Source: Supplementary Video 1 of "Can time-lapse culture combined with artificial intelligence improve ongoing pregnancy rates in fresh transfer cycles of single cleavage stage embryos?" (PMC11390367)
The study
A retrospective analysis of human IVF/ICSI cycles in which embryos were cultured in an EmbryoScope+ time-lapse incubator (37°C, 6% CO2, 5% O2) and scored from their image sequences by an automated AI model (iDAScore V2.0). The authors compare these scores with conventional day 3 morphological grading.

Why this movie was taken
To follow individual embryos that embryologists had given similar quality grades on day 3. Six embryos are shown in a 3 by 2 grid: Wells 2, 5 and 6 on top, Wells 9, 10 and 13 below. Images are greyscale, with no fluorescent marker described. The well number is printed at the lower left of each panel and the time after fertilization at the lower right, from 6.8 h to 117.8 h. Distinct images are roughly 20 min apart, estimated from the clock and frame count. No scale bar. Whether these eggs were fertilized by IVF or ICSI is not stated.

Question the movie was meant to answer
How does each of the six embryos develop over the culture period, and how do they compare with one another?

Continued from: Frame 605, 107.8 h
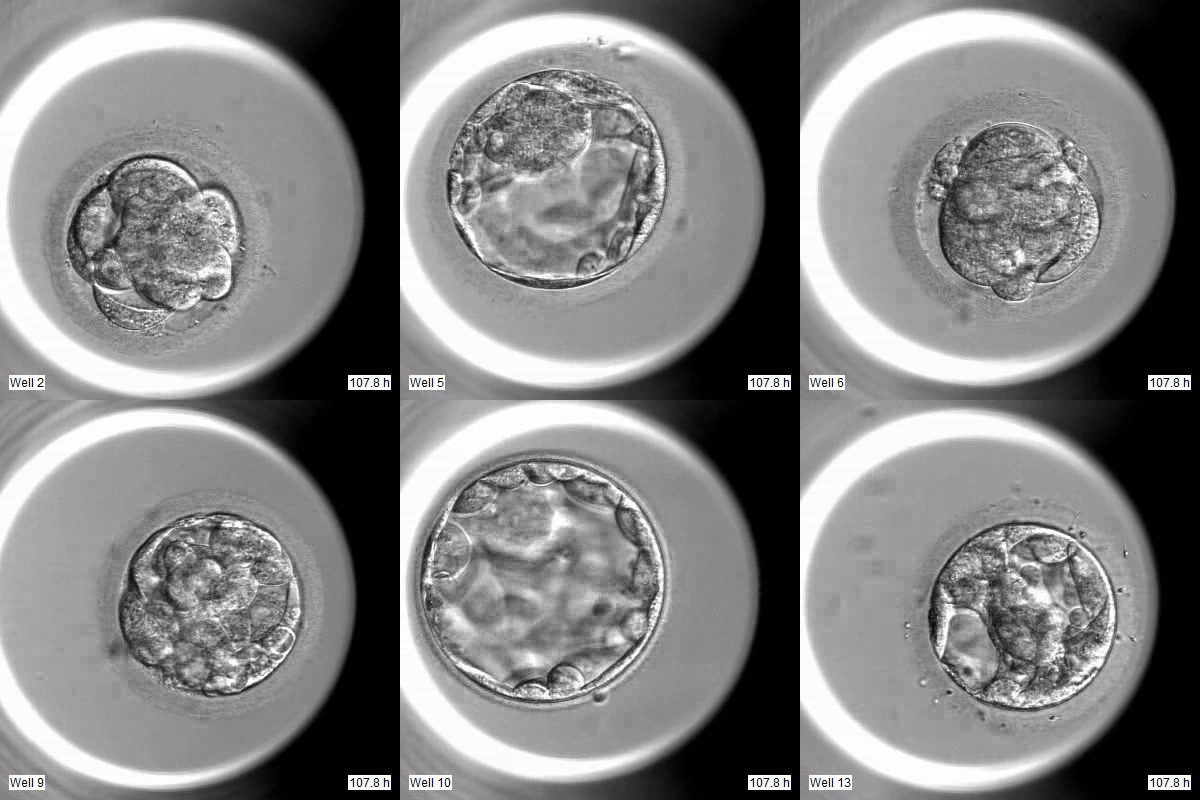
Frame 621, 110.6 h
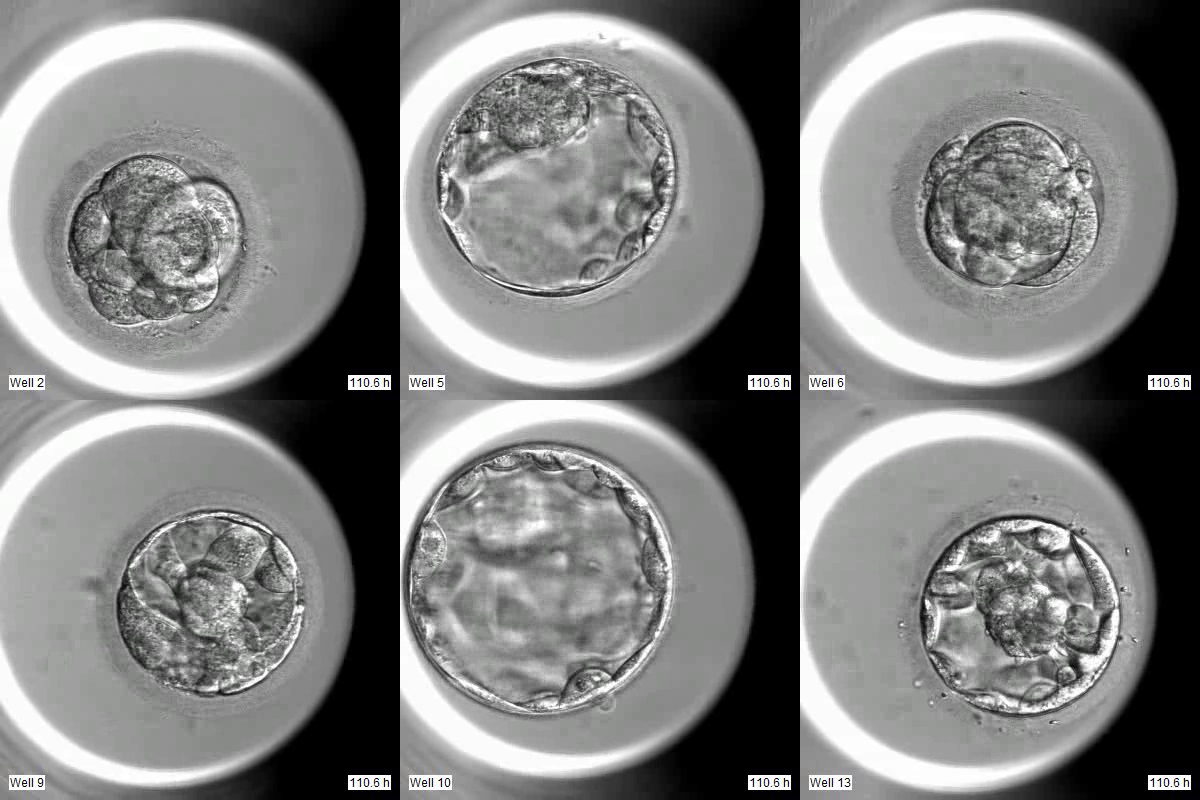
Fluid pumping by the outer epithelium now cavitates a fourth embryo. Well 9's marginal space becomes a sharply bounded lumen by 109.1 h, and further clear compartments open on the other side of its cell mass by 110.6 h. Its overall width barely grows, so early fluid mainly separates cells and leaves rounded, granular cells in the middle, some perhaps future inner cell mass.

Well 13's lumens connect in this view as its dividing column breaks from most wall contacts and gathers into a central clump, probably through cohesion among inner cells. Wells 5 and 10 each widen by nearly a tenth without collapse, stretching the zona thinner. Well 5 keeps a distinct inner cell mass, but Well 10's granular patch fades again, so its inner cell mass remains uncertain. One bulging wall cell there, containing a round nucleus or vacuole, flattens.

Well 6 draws in its protrusion from about 109.1 h, favouring a reversible bulge. Well 2 only rearranges overlapping cells; neither has a cavity.

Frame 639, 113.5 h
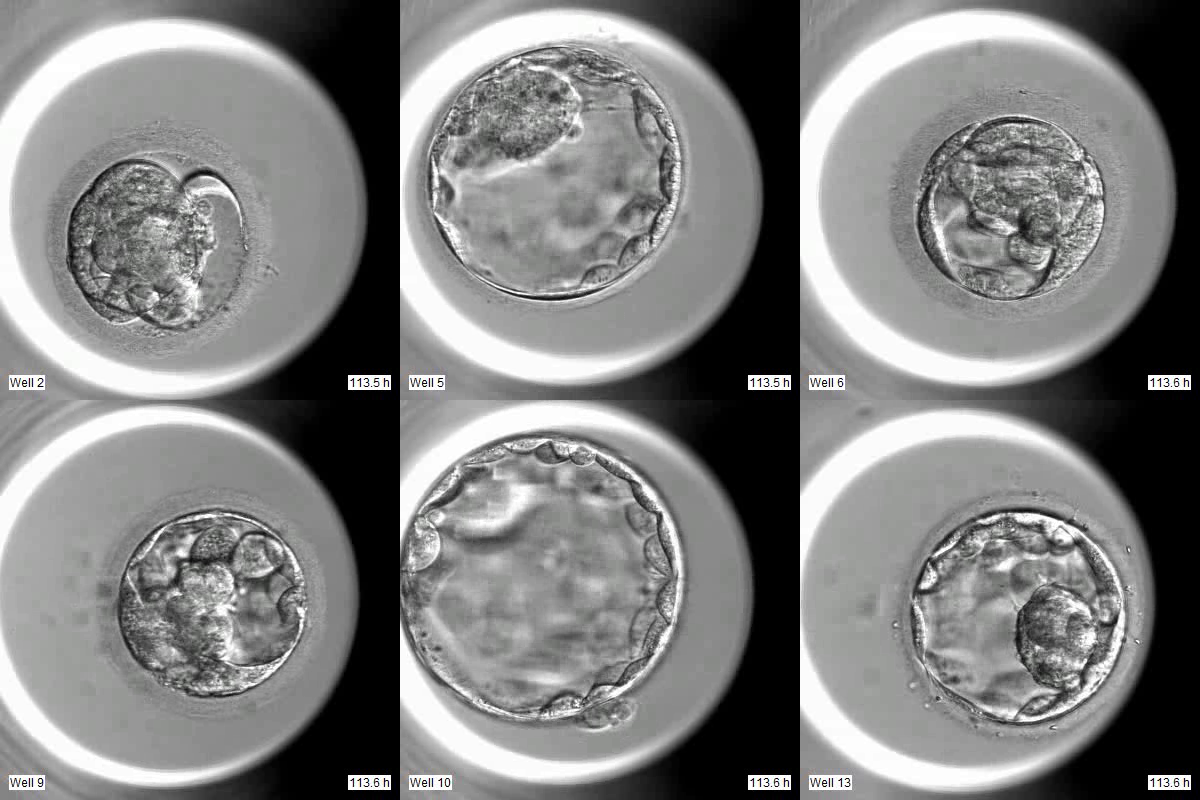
Fluid accumulation now reaches the two laggards, so all six embryos probably cavitate. Well 6 opens a clear marginal space by 111.8 h that widens under stretched outer cells while the embryo enlarges slightly. In Well 2, a pale space spreads between 112.5 and 113.1 h beneath a thin crescent-shaped cell, pushing the granular mass aside. That is probably a blastocoel, though a widened perivitelline space is possible.

Well 9's lumens shrink as cells crowd in at about 111.4 h, then merge into a larger one by 112.5 h, probably a leak and reseal. Well 13's clump rounds up against one wall as a convincing inner cell mass beside one broad cavity.

Wells 5, 10 and 13 widen by roughly 6–8%. A body outside Well 10's thinned zona enlarges as the adjoining wall cell flattens. Trophectoderm is probably herniating through a small breach, an early hatching step under cavity pressure, though extruded fragments could look similar.

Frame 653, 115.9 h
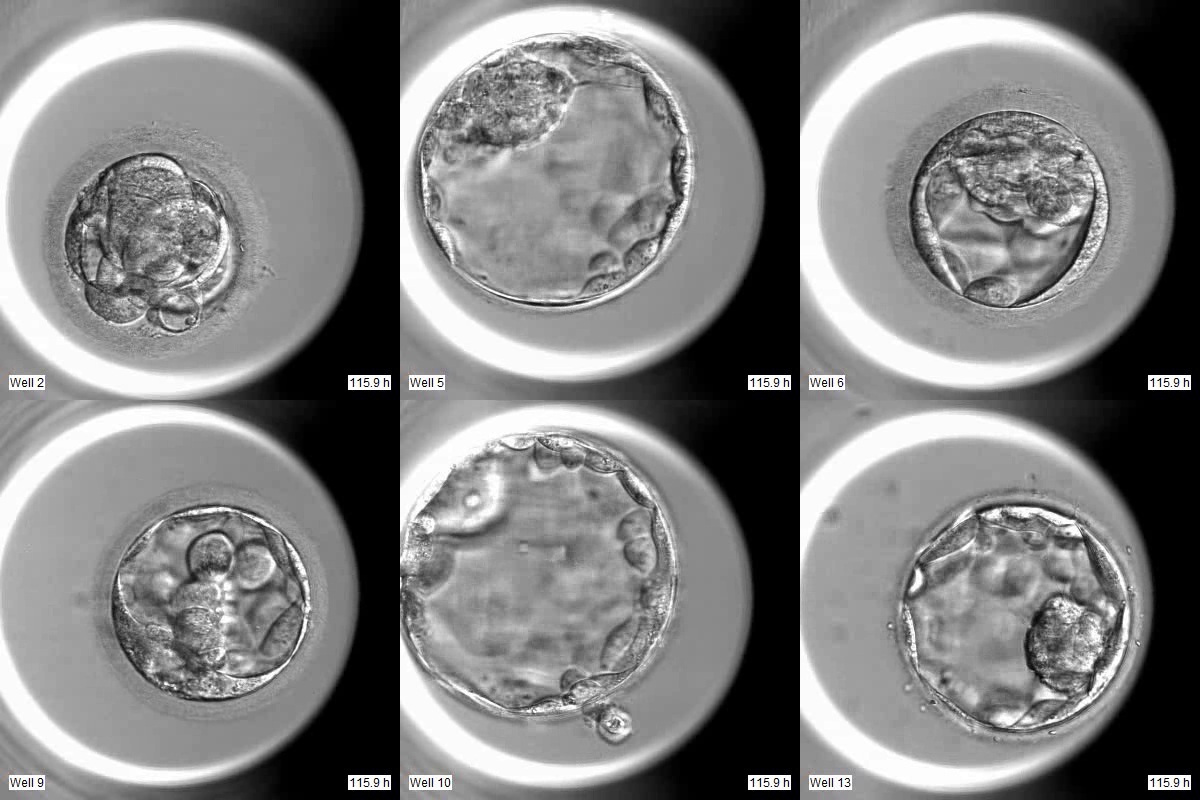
Continued fluid pumping enlarges Wells 5, 6, 9 and 13 by roughly 5–9%, Well 9 least, but Well 2 loses its apparent cavity. There, the thin crescent-shaped cell or bleb slides around the margin and swells into a clear oval by 114.6 h as the pale space shrinks. A granular lobe fills that side by 115.3 h. The space was therefore not a lasting blastocoel as I had suggested; it was either perivitelline space or a leaky early lumen, so Well 2 remains unconfirmed.

Well 6 strengthens its case: one cavity broadens, presses the granular cells to one side and stretches the wall. Well 9's lumen grows around a still-rounded cell column. Wells 5 and 13 keep distinct inner cell masses.

Well 10's outer body becomes a rounded knob on a narrow neck leading to wall cells, favouring herniation over a loose fragment. After 115.3 h the blastocyst shrinks by about 5% in width and part of its wall leaves the zona, probably through a small leak, perhaps at this breach, or contraction.

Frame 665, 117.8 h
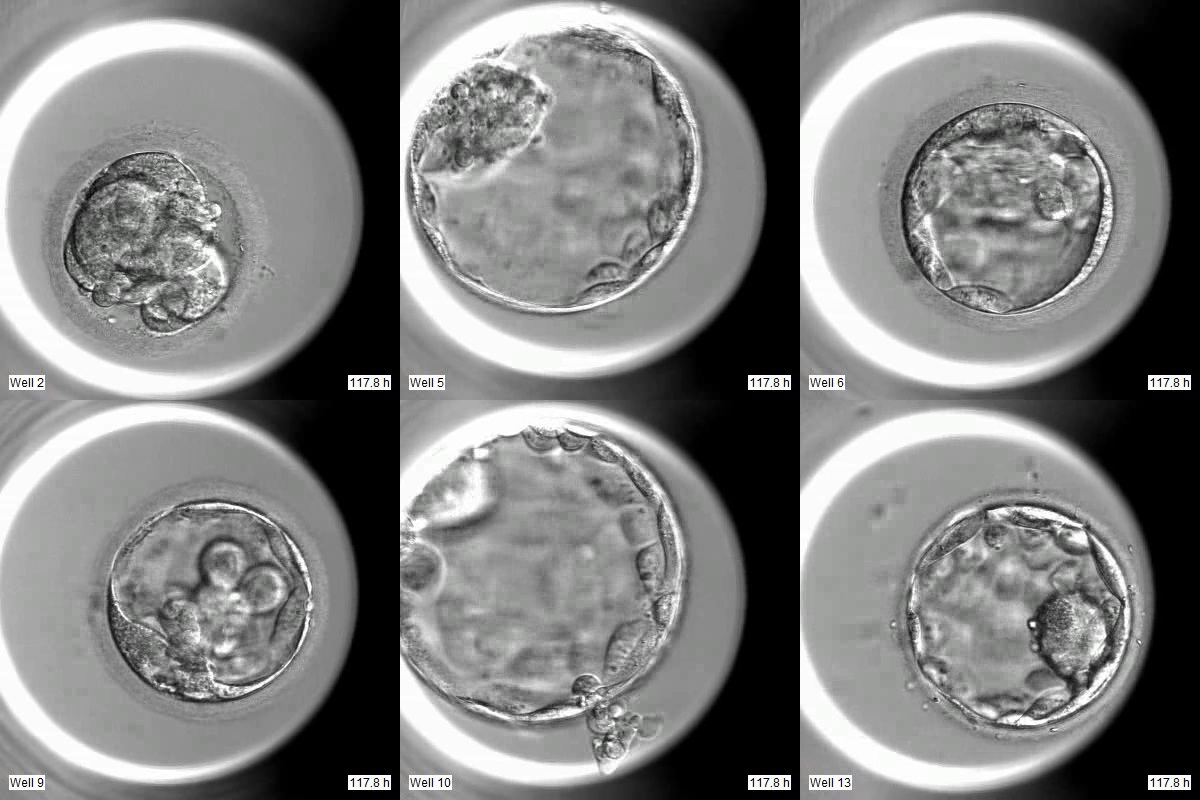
Pressure and contraction now separate the six embryos clearly. Well 10 pushes more material through its breach: the single knob becomes several lobes by about 117 h and a cluster of small spheres by 117.8 h, while a rounded wall cell sits at the neck. The cavity stays expanded, so the breach is probably plugged. Blebbing trophectoderm at an early hatching site remains likeliest, though fragmented or extruded cells now look more plausible.

Well 5 widens by about 5% and loses the strand tethering its inner cell mass to the wall; that clump and Well 13's round up further, consistent with cohesive inner cells. Well 9's rounded cells detach from the roof and gather centrally. Well 6 also widens slightly, but its granular mass abruptly thins or leaves focus after 117.2 h, leaving its inner cell mass uncertain. Well 2 contracts into cleft lobes without a cavity.

Similar day 3 grades therefore end in outcomes from no confirmed blastocyst to probable early hatching.

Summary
The zygote divides its stored cytoplasm into smaller blastomeres, which adhere and form an epithelium. In mammals generally, that epithelium pumps ions, water follows, and a blastocoel opens around the inner cell mass. All six eggs were undivided at 6.8 h; Well 9 later showed two clear pronuclei. Well 10 cleaved by 25.2 h and Well 2 last, by 31.8 h, each embryo within roughly 3 h of losing its pronuclei. Most held about four cells near 45 h and about eight by 65–70 h. Borders faded from about 75 h, sometimes reversibly; Well 5 compacted most completely, by 88.7 h. Well 10 cavitated from about 92 h, collapsed by 99 h and regained its width by about 102 h. Well 5 had one broad cavity by 97.7 h; Well 13 cavitated convincingly by 105.4 h, Well 9 by 109.1 h and Well 6 from 111.8 h. Well 2 never kept a cavity. At 117.8 h, Wells 5 and 10 were widely expanded over thin zonae, and Well 10 had material outside its zona. Transcription, pumping and tension were inferred, not seen.

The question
The movie answers this partly. It shows each embryo's course and a clear divergence: roughly similar stages near 65–70 h, five probable blastocysts and one cleft mass without a cavity at 117.8 h. Well 5 combines full expansion with a distinct inner cell mass; Well 13 is smaller with a compact one. Well 10 is largest, but the bright clump on its wall is only a candidate inner cell mass. Well 9 has a wall-attached granular mass plus loose rounded cells; Well 6 has no convincing inner cell mass. The 56.9, 88.7, 105.4 and 117.8 h frames show this best. Scores, ploidy and pregnancy outcome are not shown, so viability cannot be ranked.

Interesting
Well 10 had a ruffled, blebbing margin at 56.9 h that largely smoothed by 63.6 h, yet it cavitated first. Some apparent fragmentation may be reversible cortical blebbing; I am moderately confident, since a few fragments remained and focus could hide others. Three-dimensional imaging with membrane and F-actin labels in donated research embryos would test it.

Cells may be excluded or left loose. A pale body lay outside Well 5's compact mass at 88.7 h, and rounded cells sit inside Well 9's cavity at 117.8 h. They could be aneuploid, dying or poorly adhesive; their position is clear, the cause a guess. Single-cell sequencing with E-cadherin and cell-death staining would help.

Well 2 produced a third, smaller body at first cleavage and never held a cavity. The body was nearly half the zygote's width and probably divided at about 55 h, so it was more likely a blastomere than a fragment. In other human embryos, tripolar cleavages scatter chromosomes and often end in arrest (PMC5575028). That cause is only a guess here. Live DNA and spindle imaging, then ploidy testing across many embryos, would test it.

